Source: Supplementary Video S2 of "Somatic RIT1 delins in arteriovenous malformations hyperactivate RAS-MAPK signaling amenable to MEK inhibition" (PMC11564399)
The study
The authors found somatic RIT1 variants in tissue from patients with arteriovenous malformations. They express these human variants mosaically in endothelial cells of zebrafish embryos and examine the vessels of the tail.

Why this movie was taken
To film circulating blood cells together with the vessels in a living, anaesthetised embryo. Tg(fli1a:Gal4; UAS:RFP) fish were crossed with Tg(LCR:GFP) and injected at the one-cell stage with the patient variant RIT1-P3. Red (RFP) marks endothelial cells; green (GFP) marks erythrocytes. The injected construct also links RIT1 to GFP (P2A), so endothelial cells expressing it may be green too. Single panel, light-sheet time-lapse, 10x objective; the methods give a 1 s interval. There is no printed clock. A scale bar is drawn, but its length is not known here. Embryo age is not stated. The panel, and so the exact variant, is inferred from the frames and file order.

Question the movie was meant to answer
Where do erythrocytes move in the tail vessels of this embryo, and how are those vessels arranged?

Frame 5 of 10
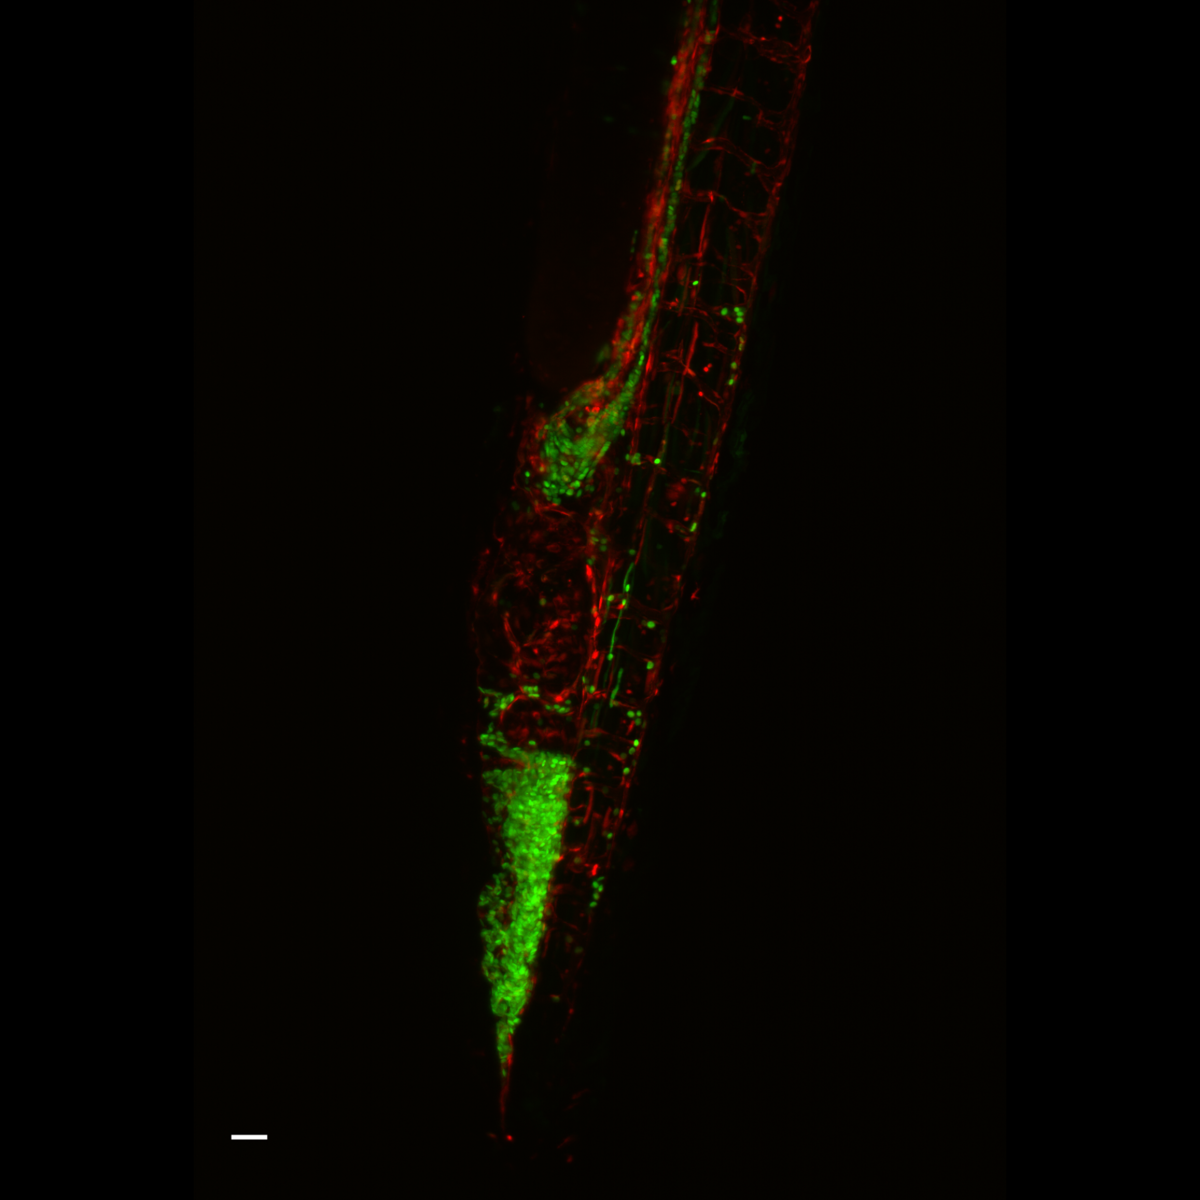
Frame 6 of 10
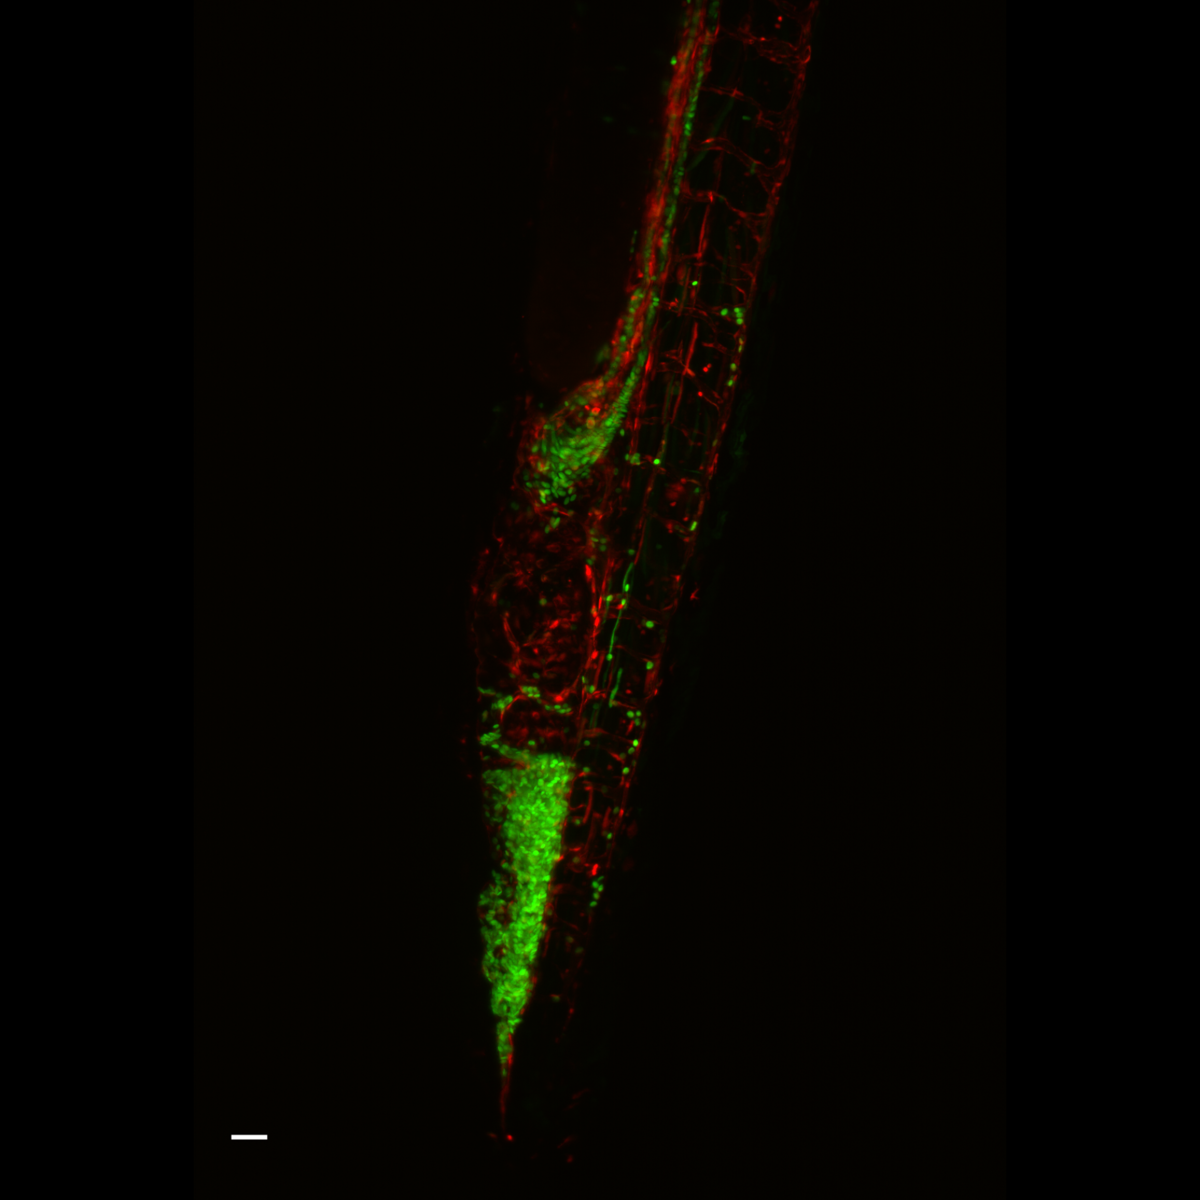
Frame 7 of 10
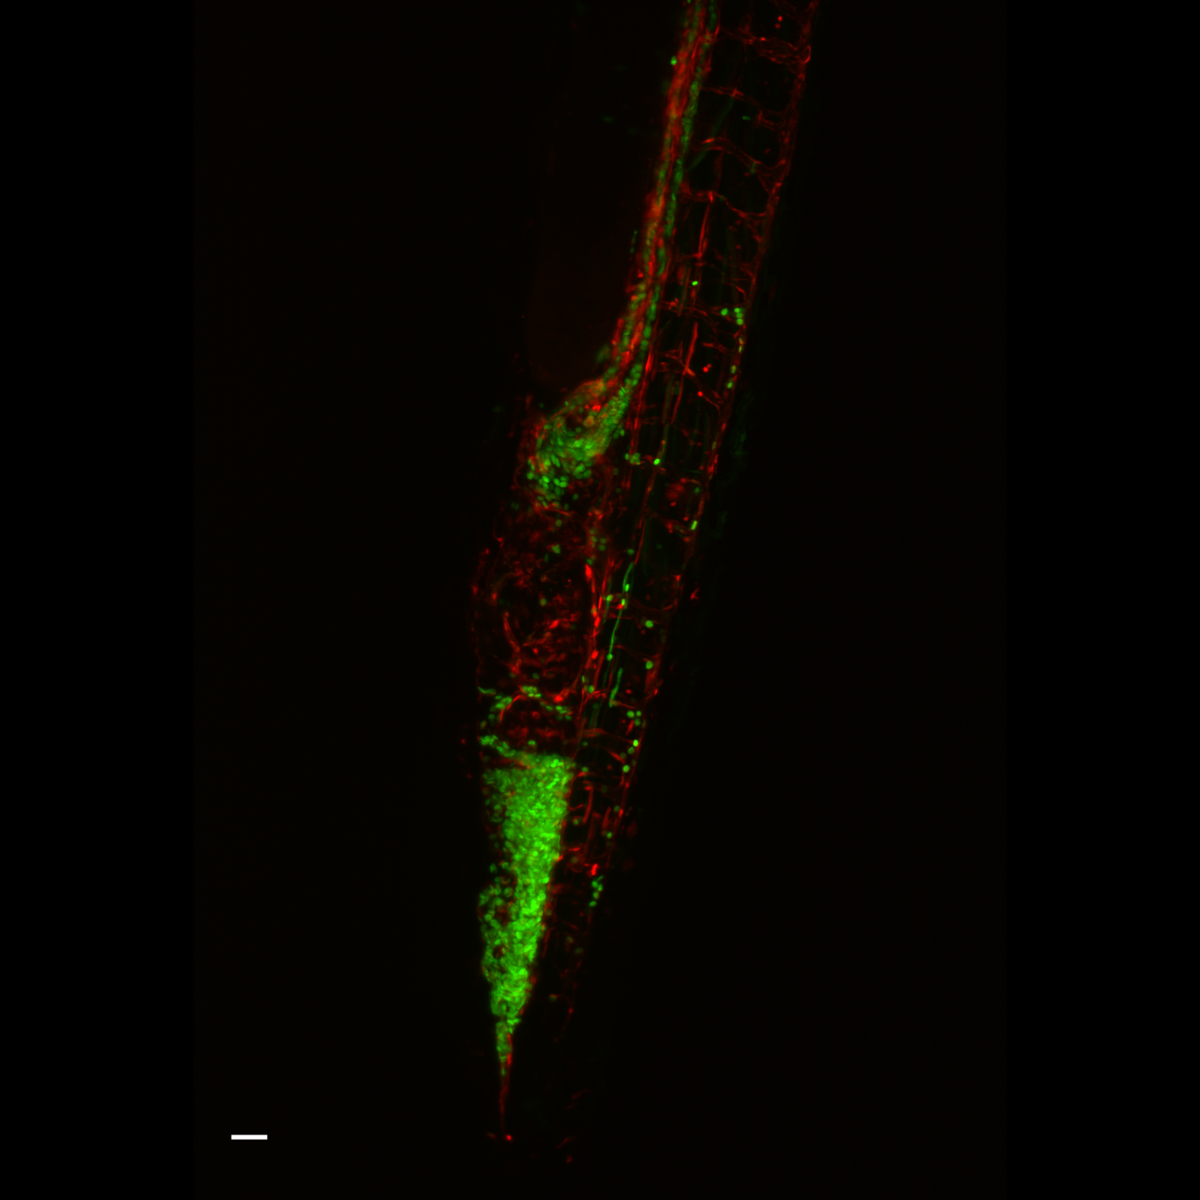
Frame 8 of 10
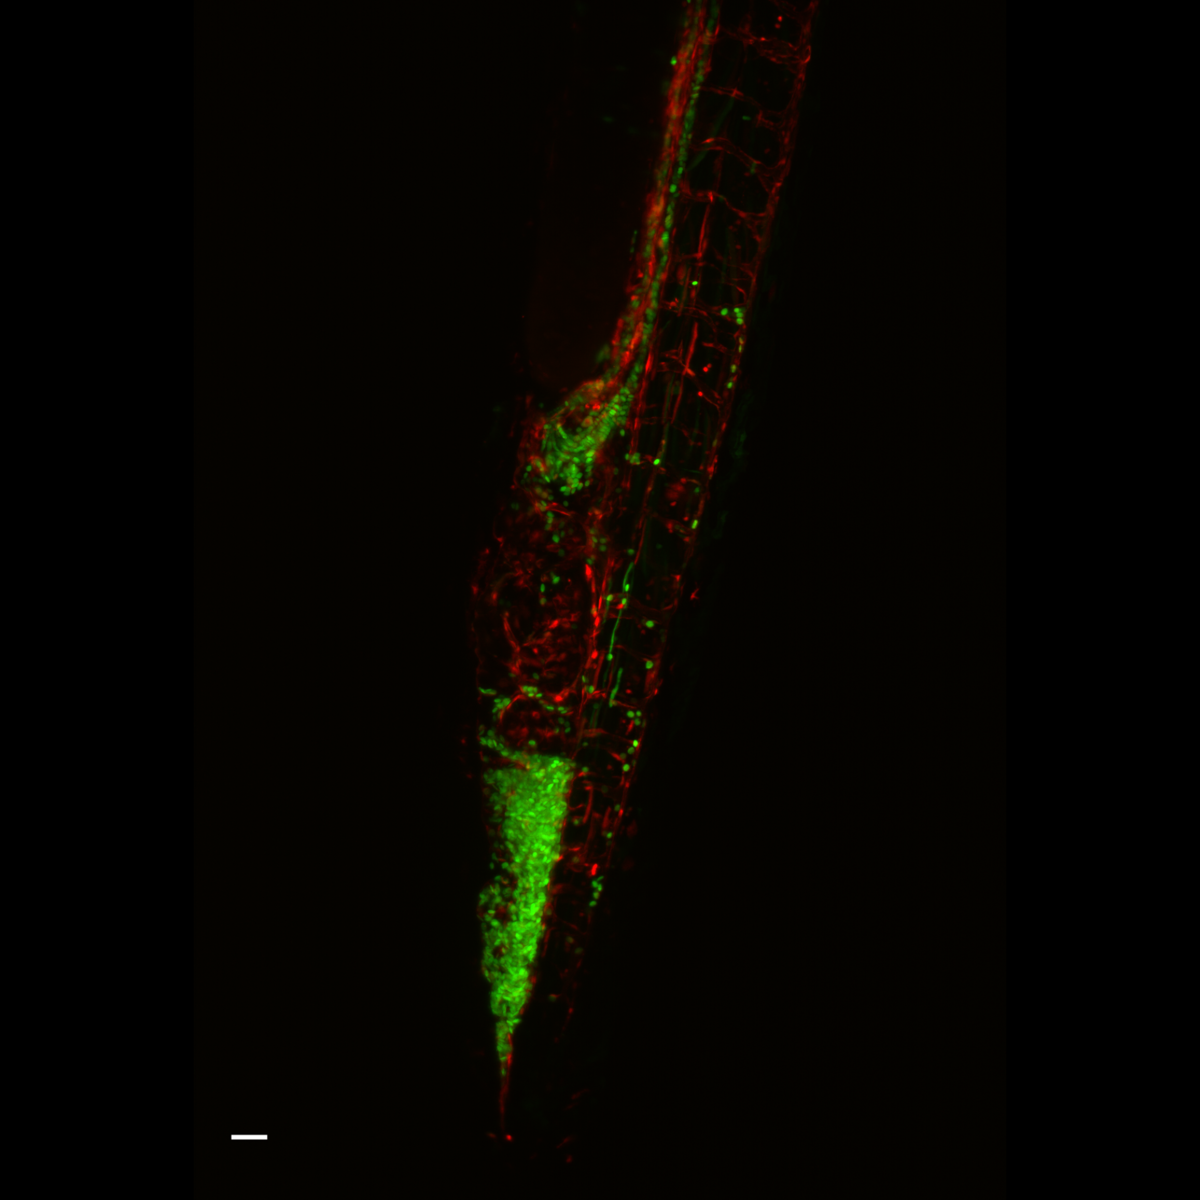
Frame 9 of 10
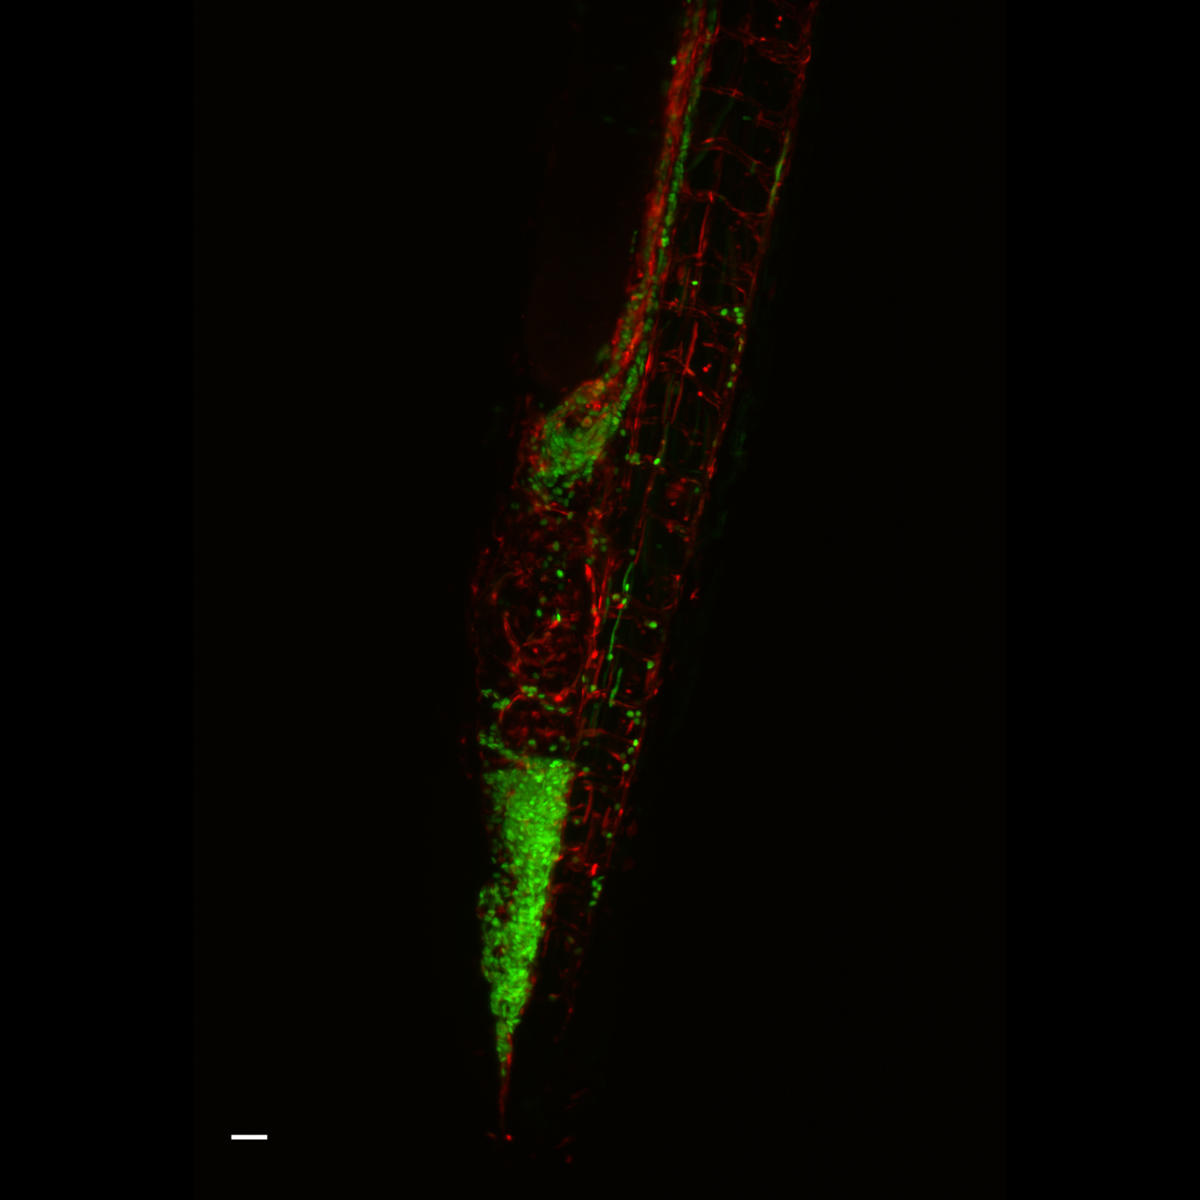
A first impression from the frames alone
An almost blood-free malformed network begins to receive an ordered stream of erythrocytes during the movie. Seen: erythrocytes crowd the pocket's tailward edge (frame 5), a few lie beyond the bordering strand (frame 6), and a leading group then advances about three to four cell lengths per interval through frame 10 with others trailing. The visible endothelium does not change. Established: the network lies beyond a region of fast axial turnover, and erythrocytes enter narrow channels only when pressure can deform or push them through. Inference: a narrow outlet has opened or been forced, so the distal lesion is intermittently rather than permanently excluded from flow. A single snapshot of such a shunt would miss this. A transient rise in cardiac output, a transient plug clearing, or a contractile or valve-like endothelial constriction could each cause it.

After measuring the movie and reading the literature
Blood cells sink into a no-flow malformation
About halfway through this one movie a small batch of red blood cells leaves the edge of a fast-flowing shunt and moves straight down through an almost empty malformed vessel space, most likely sinking under gravity, as the authors already describe, rather than being pushed through a newly opened channel.

In this embryo aortic blood turns back into the vein at a pocket near the end of the yolk extension, leaving malformed tail vessels beyond it with little flow. The first reader saw erythrocytes begin to cross that quiet region. This is correct, for one event in one embryo. Corridor signal is near zero through frame 5 and rises about three-hundredfold by frame 10; detected cells rise from 0-1 to 13. Without any assumed direction, the pattern shifts tailward in 4 of 4 frame pairs, by 27-36 pixels, with hardly any sideways movement. Drift and repeated frames are excluded.

What caused it cannot be tested here: the file has no clock, no depth, no heart and no horizontally mounted repeat. The other three movies are brightfield or dextran.

The reader's cause, an outlet opening to perfuse the lesion, is not supported. The bordering strand shows no visible opening, and cells fall as a wide, loose shower rather than through channels. Their path keeps within a degree of image vertical although the body tilts about 14 degrees. Below, cells already leave ledges downwards before the event, though part of that signal loss is fading. The authors' caption states that erythrocytes sediment in this distal lesion because of the proximal shunt, absent flow and upright embryo. I hold spill-over and settling at about 70%.

Several measurements go against it. With the stated 1 s interval the cells move about 48 µm/s, more than ten times my estimate for sinking; settling requires a multi-second stack per frame, which is plausible but inferred. Speeds differ threefold between cells and do not follow brightness. Some cells in the cavity do not sink. The pile's top is not measurably level throughout. In frames 9-10 about four stalled cells in neighbouring trunk vessels shift, at least one headward, and a streak appears in the dorsal vessel. A pressure change is therefore possible (about 20%), but it is seen about three frames after the release.

Figures 3 and 4 and supplementary figures S4 and S5 show still vessels and treatment results, not this event. Related published lesions hold stagnant blood: ccm2 lesions release trapped cells when pillars regress, and BRAF mosaics impede flow.

What remains new is small: the timing and size of one batch. The frame time stored with the original file, or the same embryo imaged horizontally or inverted, would separate sinking from flow.

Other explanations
1. Pressure surge or rise in cardiac output pushing blood in: about 20%, may coexist. FOR: required if the interval really is 1 s; about four cells in trunk vessels beside the lesion, still through frame 8, shift in frames 9-10, at least one of them headward, so not by gravity, and a streak appears in the dorsal vessel at frame 9. AGAINST: these follow the onset by about three frames; pocket change per frame shows no step at frame 6 (11-13 throughout), though sampling is far too slow to read the heartbeat; direction follows image vertical.
2. Outlet, plug or endothelial strand opening (the reader's version): about 5%. No visible opening; the shower is wide. A gap out of plane cannot be excluded.
3. Overlying vessel not connected to the pocket: about 4%. Cells appear continuously from the pocket edge and no red-walled tube lines the path; no depth stack.
4. Artefact: about 1%.

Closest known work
Nearest: PMC11564399, the source (opened by passages): same movie, caption already states erythrocytes sediment in the flow-poor distal lesion of the upright embryo. Left over: only timing, count and step size of one batch.
PMC8175082 (ccm2 CRISPR, eLife 2021; opened by passages): dilated caudal venous plexus, sluggish flow, retained erythrocytes; trapped cells circulate again when a pillar regresses. Different gene; release by pillar loss; no settling described in passages read.
PMC5873857 (BRAF/MAP2K1 mosaic, JCI 2018; opened by passages): caudal plexus malformations with severely impeded flow, a minority improving spontaneously. No entry of individual cells described.
Not opened, listing only: PMC5054008, PMC11849999. Searches on sedimentation and intermittent flow gave nothing closer.

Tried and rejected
- Drift, splicing, repeats: rejected.
- My first linking of cells (20 links) assumed a 28 px downward step, so its mean dy and dx are biased; an unassisted global match on cell centres gave down-shifts in 3 of 4 transitions and -1 px in transition 6-7 (2 of 3 cells). Replaced by the unprejudiced cross-correlation, 4 of 4 down.
- Level pile top as evidence for gravity direction: automatic slopes unreliable; no longer relied on.
- Clumps sink faster: no correlation, r = -0.02.
- Lower-chamber cells as a speed control: too few, identities ambiguous; only direction by eye.
- Heart-output proxy from pocket change: no step at frame 6, but undersampled.
- Same event in S1b: not testable.

